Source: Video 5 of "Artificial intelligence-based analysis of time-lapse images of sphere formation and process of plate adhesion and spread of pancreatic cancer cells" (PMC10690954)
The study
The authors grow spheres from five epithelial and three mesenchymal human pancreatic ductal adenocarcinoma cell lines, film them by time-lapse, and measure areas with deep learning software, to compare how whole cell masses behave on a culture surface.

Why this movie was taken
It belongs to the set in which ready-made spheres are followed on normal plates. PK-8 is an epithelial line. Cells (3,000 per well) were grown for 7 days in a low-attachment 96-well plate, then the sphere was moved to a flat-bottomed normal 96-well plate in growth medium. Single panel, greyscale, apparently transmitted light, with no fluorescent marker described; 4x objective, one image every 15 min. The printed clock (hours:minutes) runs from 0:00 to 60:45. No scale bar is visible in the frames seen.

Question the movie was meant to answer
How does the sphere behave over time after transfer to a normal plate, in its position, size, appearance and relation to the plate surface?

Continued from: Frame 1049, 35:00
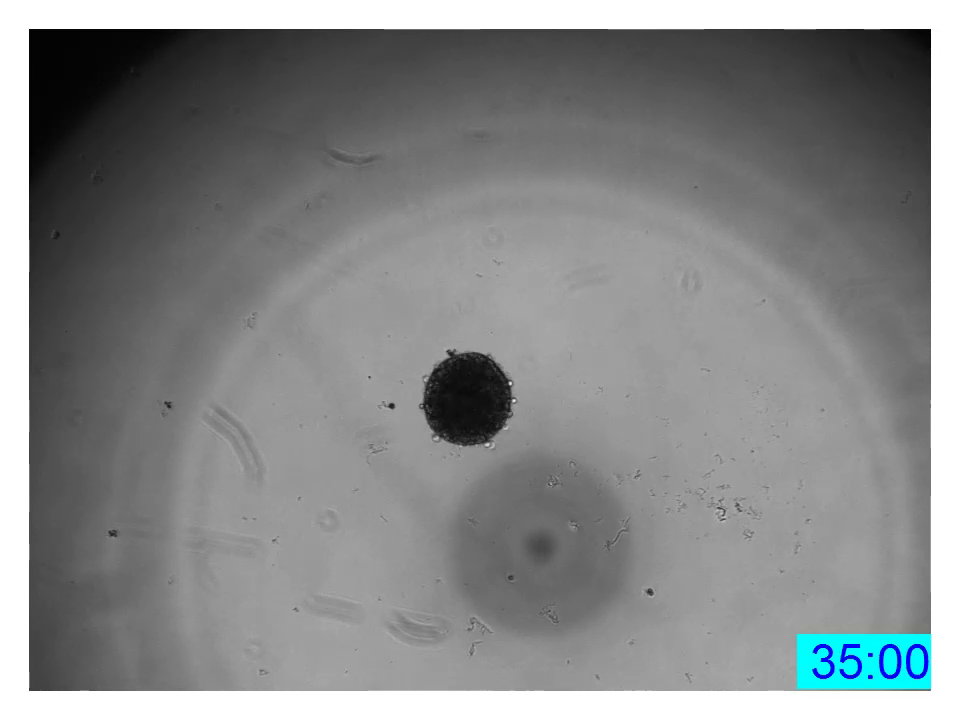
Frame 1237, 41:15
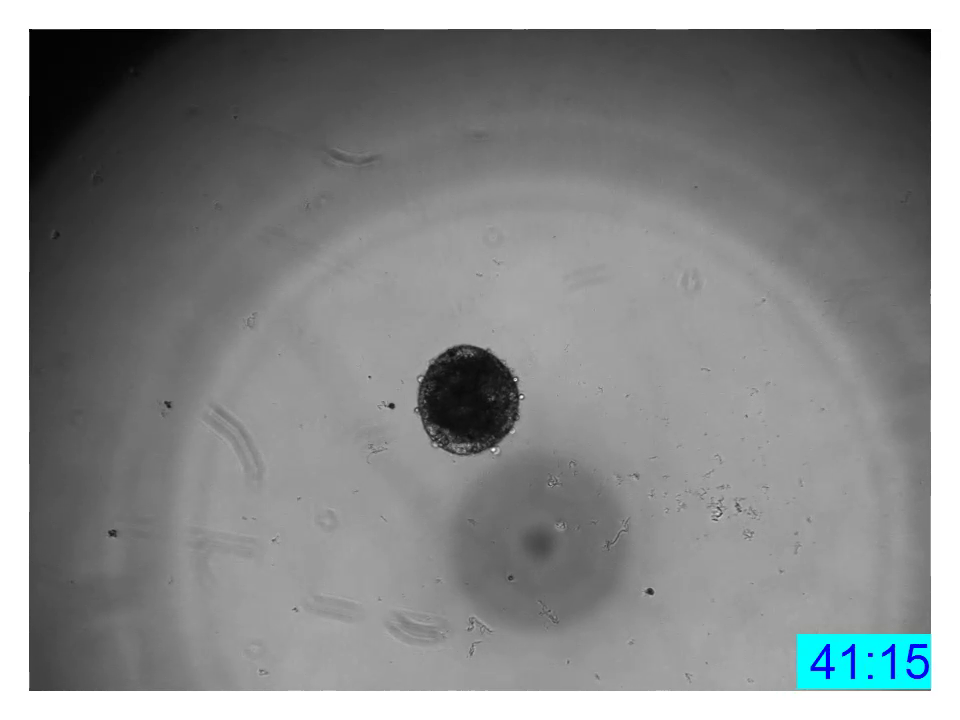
The PK-8 sphere is refilling again after its second collapse, so its outer layer has probably resealed and its cells still transport fluid inward. It loses only another 2% of its area by 35:15 and is already growing by 36:00, so this leak seems to close sooner than the first, which kept draining for about an hour. It then swells steadily until width and length are 15–19% larger, adding about a third to the projected area, or a little over half to the volume if height follows. That is at least as fast as the last refill.

The sphere has now slightly passed the size at which it last collapsed, which further argues against a fixed size limit. Pale tissue reopens first at the same kind of polar pocket, then along one flank and the opposite pole, leaving an off-centre dark core.

The tuft does not move as the surface advances; the rim swells over it within about four hours, and a dark spot remains in the same place inside the outline. It is probably a fragment stuck to the plate beneath the overhanging flank. The attached round cells move outward in order, turning only 2–6 degrees. The centre holds, and no cells spread.

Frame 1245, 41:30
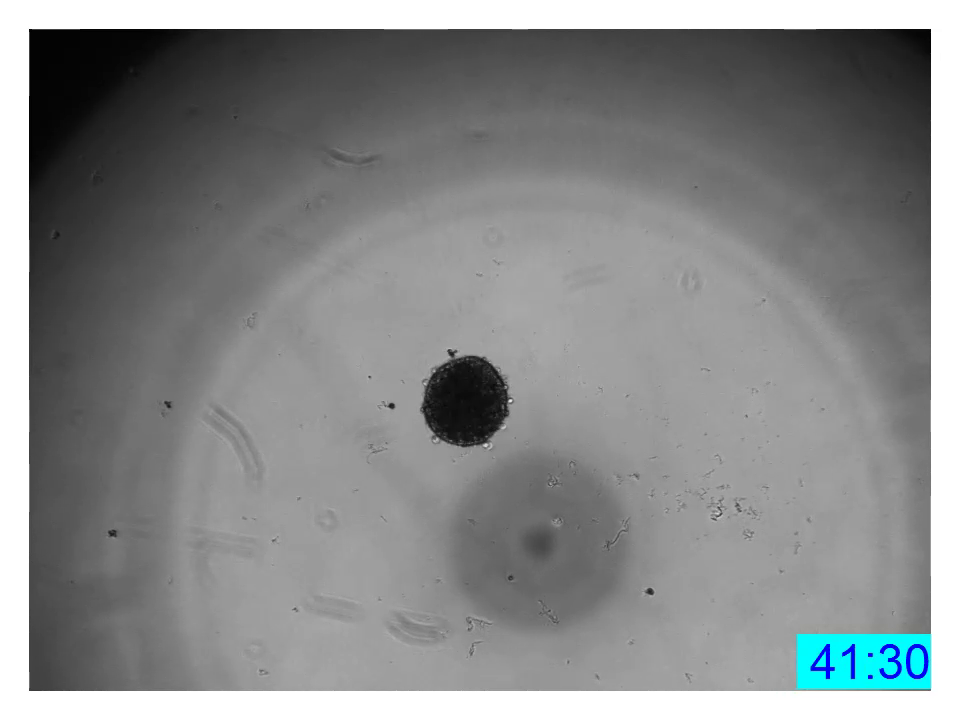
The PK-8 sphere collapses a third time, probably by venting its fluid through a reopened breach. Within 15 minutes its width and length fall by about 14–18%, roughly 30% of the projected area and, if height follows, about 40% of the volume. The pale pockets close and it shrinks slightly below the size left by the second collapse, so the packed tissue still sets the floor. About 6.5 hours separate this collapse from the last, versus just over seven before.

The ragged dark tuft reappears with the collapse, in the same place and with the same forked shape as after the last one. This time a narrow gap separates it from the rim, which further suggests a fragment stuck to the plate that the shrinking flank uncovers. It therefore gives no evidence of cells pushed out, and does not mark the breach. The sphere gave way only a few percent beyond its previous failure size, so the earlier argument against any size limit was too strong: resealed tissue may have a reduced, fairly repeatable limit.

The attached cells move inward in order, turning only 2–3 degrees, so cohesion survives. No cells spread.

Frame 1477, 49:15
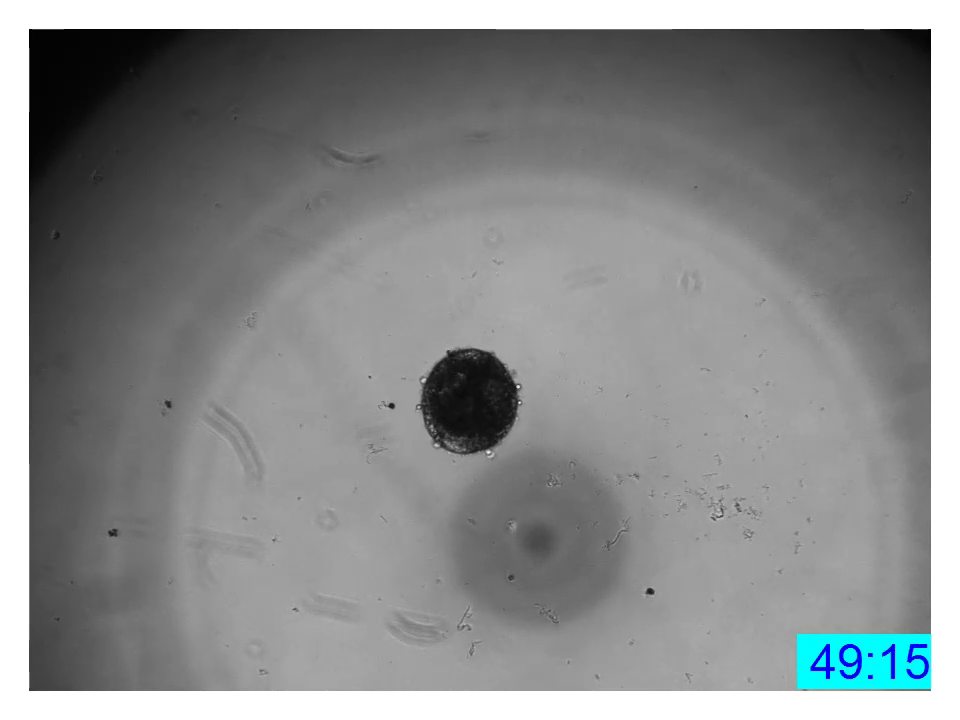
The PK-8 sphere is refilling a fourth time, so its outer layer has probably resealed after the third collapse and still supports inward fluid transport. It loses another 4% of its area by 42:00 and is back to its 41:30 size by about 43:00, so the leak probably closes within an hour. It then swells steadily until width and length are about 14–18% above the minimum, roughly a third more projected area than at 41:30 and, if height follows, half again the volume. That gain is slightly smaller than the last refill's but took nearly eight hours, so net filling has slowed, through weaker transport or more leakage. Still a little smaller than at its last failure, the sphere has not vented.

Pale tissue reopens as a crescent at the usual pole, along the flanks and in a patch within the core. The tuft stays fixed while the advancing rim first meets it and then swells over it, leaving only a dark tip in view.

The attached cells move outward with little rotation. The centre holds while a loose clump drifts nearby, consistent with anchorage, but no cells spread.

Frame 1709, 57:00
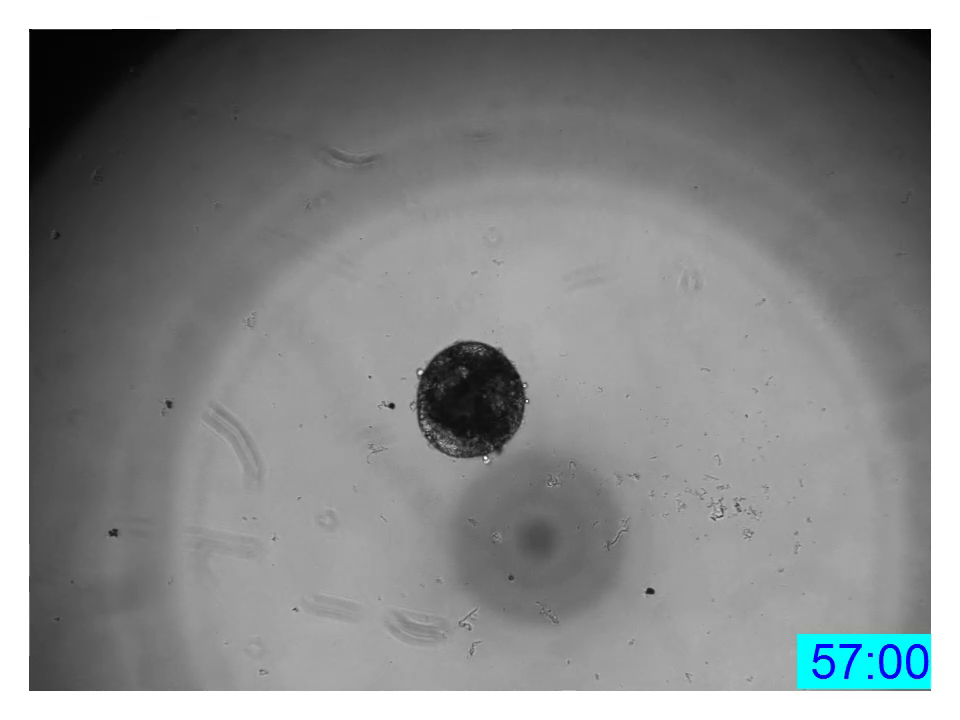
The PK-8 sphere keeps filling without venting, so its outer layer now holds for more than 15 hours after the third collapse, over twice the earlier collapse intervals. Width and length grow steadily by another 10–12%, adding nearly a quarter to the projected area and, if height follows, over a third to the volume. Net inflow therefore continues at about its previous rate. The sphere is about 7% larger in diameter than when it last failed but still below its first peak, so the repair may be stronger this time and the idea of a repeatable limit weakens.

Pale tissue spreads at both poles, along the flanks and into the core, consistent with several enlarging fluid spaces. The old tuft is now hidden under the swollen flank. From about 55:00 a dark knob projects beside the main pale pole, well away from it. It appears during filling, so it may be extruding cells, a local bulge or a small leak.

Most attached cells move outward in order with little rotation. The centre holds, and no cells spread.

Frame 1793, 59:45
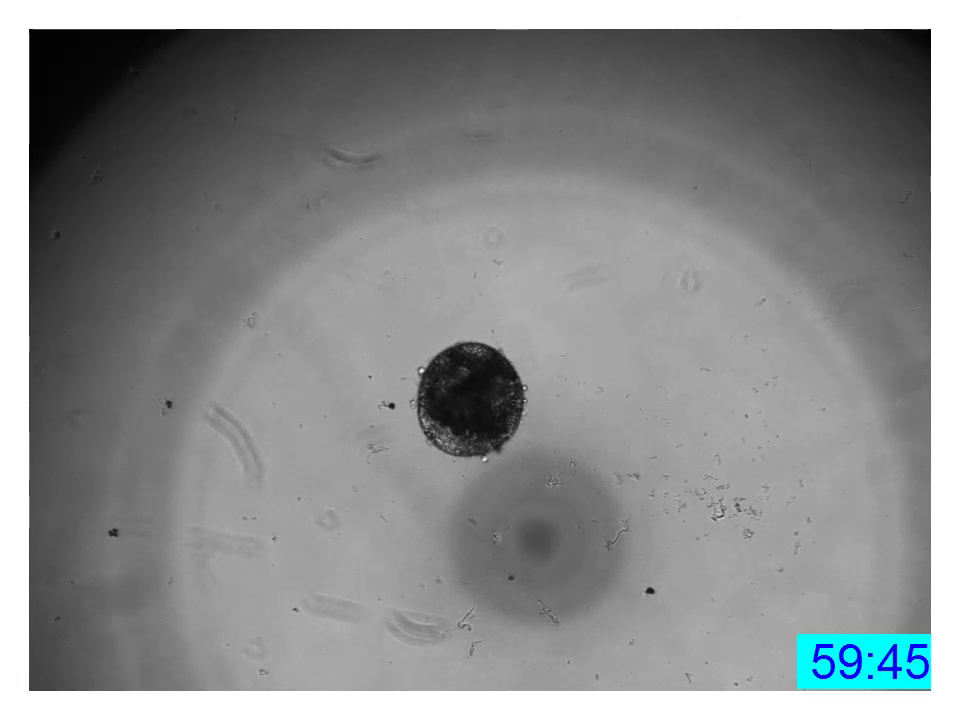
The PK-8 sphere keeps filling, then loses a little volume, most likely because its outer layer leaks without giving way completely. Width and length grow by about 3% until roughly 59:15, much the same pace as before. By 59:45 they have dropped by about 5% and the projected area by about 9%, leaving the sphere slightly smaller than at 57:00. The pale patches over the core dim as it shrinks, while the main polar crescent and flank stay translucent. Some fluid spaces therefore seem to close while others remain filled. In size this resembles the dip after 11:15, but it is faster; like the small loss at 27:15, it could also be the start of a fuller venting. A brief actomyosin contraction remains possible.

The dark knob beside the main pole was already present and does not visibly lengthen, so it may mark a weak spot but cannot be shown to be the leak. The attached cells keep their order and turn only 1–2 degrees, so cohesion holds. The centre stays put, and still no cells spread onto the plate.

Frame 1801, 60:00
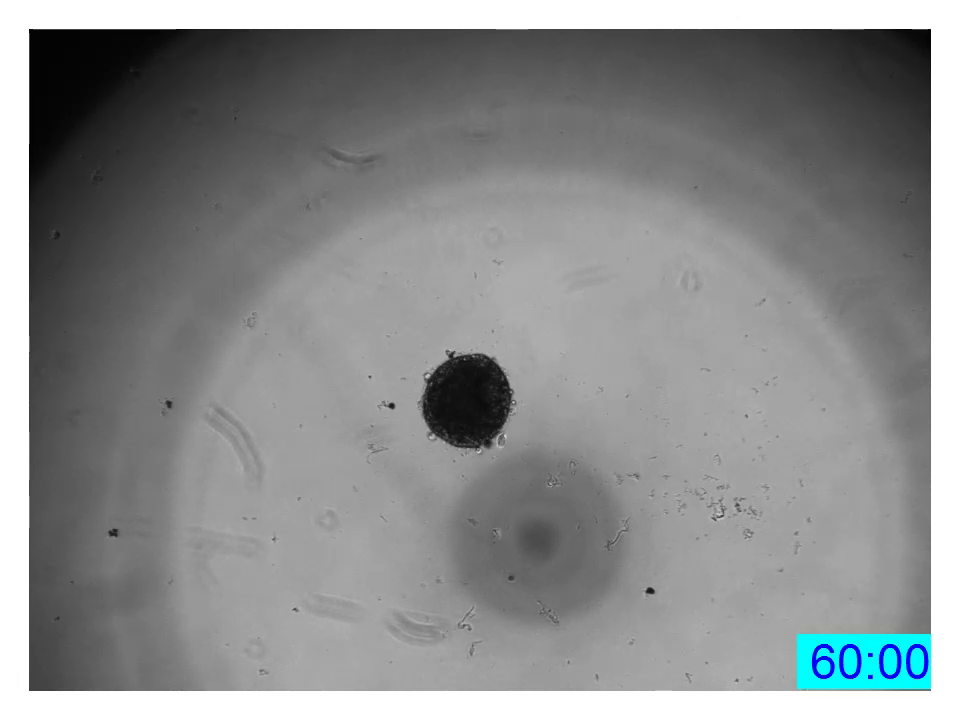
The PK-8 sphere collapses a fourth time, probably because its outer layer opens and lets fluid escape. Width and length fall by about 15–18% in 15 minutes, roughly 30% of the projected area and, if height follows, over 40% of the volume. Most pale pockets close, and the mass returns close to its earlier collapsed size, again set by the packed cells. The small loss at 59:45 now looks like the start of this venting rather than a separate minor dip.

This filling lasted about 18.5 hours and reached a larger size than the last two failures, so neither a fixed interval nor a fixed size triggers release. A translucent oval body appears beside the existing dark knob. It may be a cell or bleb pushed out there, which would make that site a possible breach, but it lies on ground the swollen sphere had covered, so it could also have been hidden until now. The ragged tuft at the opposite end is the fragment exposed by the earlier collapses, uncovered again in the same place, so it does not show that material left there.

The attached cells move inward in order, the centre shifts only slightly, and no cells spread onto the plate.

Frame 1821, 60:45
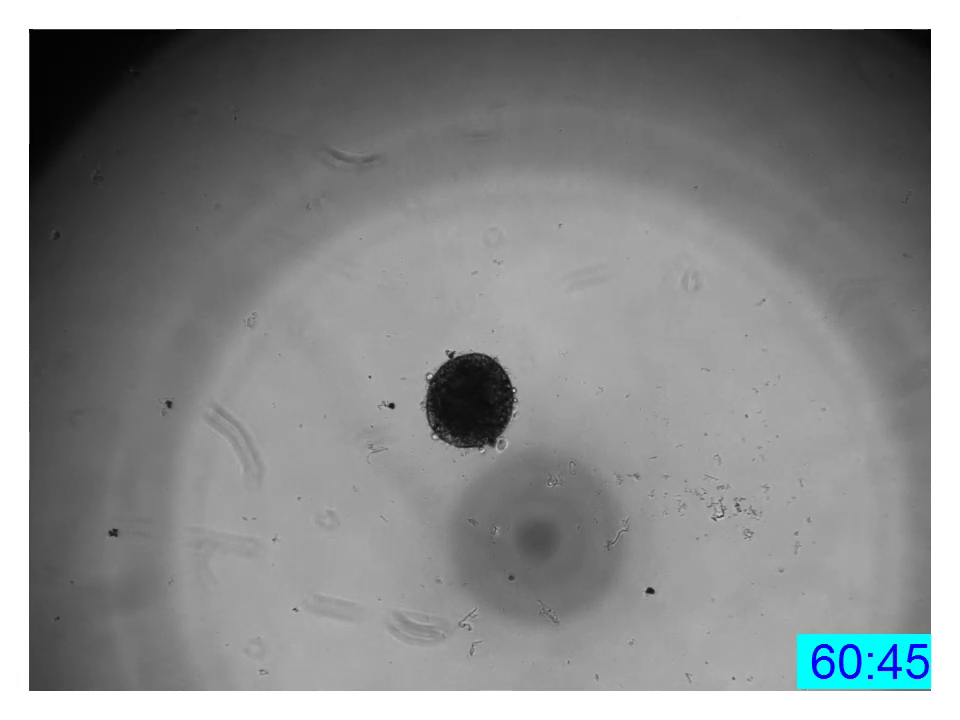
The PK-8 sphere sits near its collapsed floor, where its outer layer is probably resealing as fluid just starts to build again. Its width and length stay within about 1–2% over these 45 minutes, and it remains almost uniformly dark. Its area falls by about 2% until 60:15 and is some 2–3% above that minimum at 60:45. After the earlier ventings the same turn came within about 15 to 60 minutes, so refilling may be beginning, but the movie ends too soon to be sure that this leak closes.

The translucent oval body rounds up beside the dark knob and stays near it, as expected of a swollen, extruded cell or a membrane-bound bleb, though its identity is unproven. The tuft at the other end stays where it was, as a fragment stuck to the plate would. The sphere shifts only about 2–3% of its diameter toward the oval body's side, and the attached cells keep their order.

Over 60 hours, then, this sphere drifted, settled and cycled through filling and abrupt release while staying cohesive. No cells visibly spread, so its hold on the plate remained limited.

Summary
The PK-8 sphere behaves like a cohesive epithelial tissue that slowly fills with fluid and abruptly vents it. Cell–cell adhesion probably seals its outer layer, while ion and water transport probably inflates spaces around a dense core; no marker shows either process directly. In other work PK-8 cells express E-cadherin strongly and their spheres are covered by flat lining cells (PMC7990961), which could form such a seal. At first the sphere turned and drifted as one body, probably in medium flow, with most travel finished by about 3:30. It then swelled nearly in place until 27:00, to about twice its starting projected area, as pale tissue spread around the core. Two slow dips interrupted this, by about 12% of the area at 11:15–13:00 and 5% at 20:45–21:45. After a 3% loss at 27:15, its area roughly halved by 27:45. It refilled and collapsed again at 35:00, 41:30 and 60:00, each collapse largely complete within 15–30 minutes. After the first three it drained a little further for about 15–60 minutes and then refilled, consistent with resealing. The last filling took about 18.5 hours and ended with a 9% loss in the half hour before collapse. Attached round cells largely kept their order, so cohesion survived. At 60:45 the sphere was compact again, and no cells had visibly spread.

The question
The movie answers the question clearly for position, size and appearance, but only partly for the plate. The sphere moved early (mostly 1:00 to about 3:30, then a slow creep until about 6:30), then its centre held nearly still while loose material drifted. Its size cycled rather than changing in one direction: it enlarged by 10:45, collapsed at 27:45, had partly refilled by 34:45 and 49:15, and was compact at 60:45. Pale tissue expanded during filling and closed during collapse. Holding position suggests weak attachment, but the contact face is hidden and calmer medium could contribute. Outgrowth did not visibly occur within 60 hours. Companion movies of the study show three other cell masses with cells moving out onto the surface by about 8–12 hours and covering much more of it by 60 hours, so this sphere's failure to spread is a real difference in behaviour and not a limit of the recording.

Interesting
The repeated filling and venting may reflect retained duct-like secretion. Similar cycles of osmotic inflation and deflation occur in Hydra spheroids (PMC8664257), and opening the epithelial barrier makes the lumen of pancreatic organoids shrink (PMC12807866). I am fairly confident that fluid is involved, but not about the transporter. Fluorescent dextran in the medium, 3D imaging, forskolin, and CFTR or Na⁺/K⁺-ATPase inhibitors would test this.

Collapse size and interval varied, so the outer layer may fail at weak, repaired sites. Small losses preceded the first and fourth collapses, as if a leak opened before the layer gave way; none was resolved before the second and third. The dark tuft seen at 35:00, 41:30 and 60:00 is probably one fragment stuck to the plate, covered by each swelling and uncovered by each collapse, so it is not evidence of expelled cells. The oval body at 60:00 might be. I am moderately confident of a breach, less so of where it lies. Faster imaging with junction, actin and viability reporters, plus myosin inhibition, would separate rupture from contraction.

The final collapsed sphere is only about 3% wider and longer than at 0:00, and the sphere was slightly smaller than at the start just after the third collapse. The starting sphere may itself have been nearly empty, perhaps vented during transfer, and the tissue may have grown little, with division balanced by death or largely arrested. Area alone could then mistake fluid for growth. I am only moderately confident, because height and initial fluid content are unknown. EdU, caspase staining and cell counts would test this.

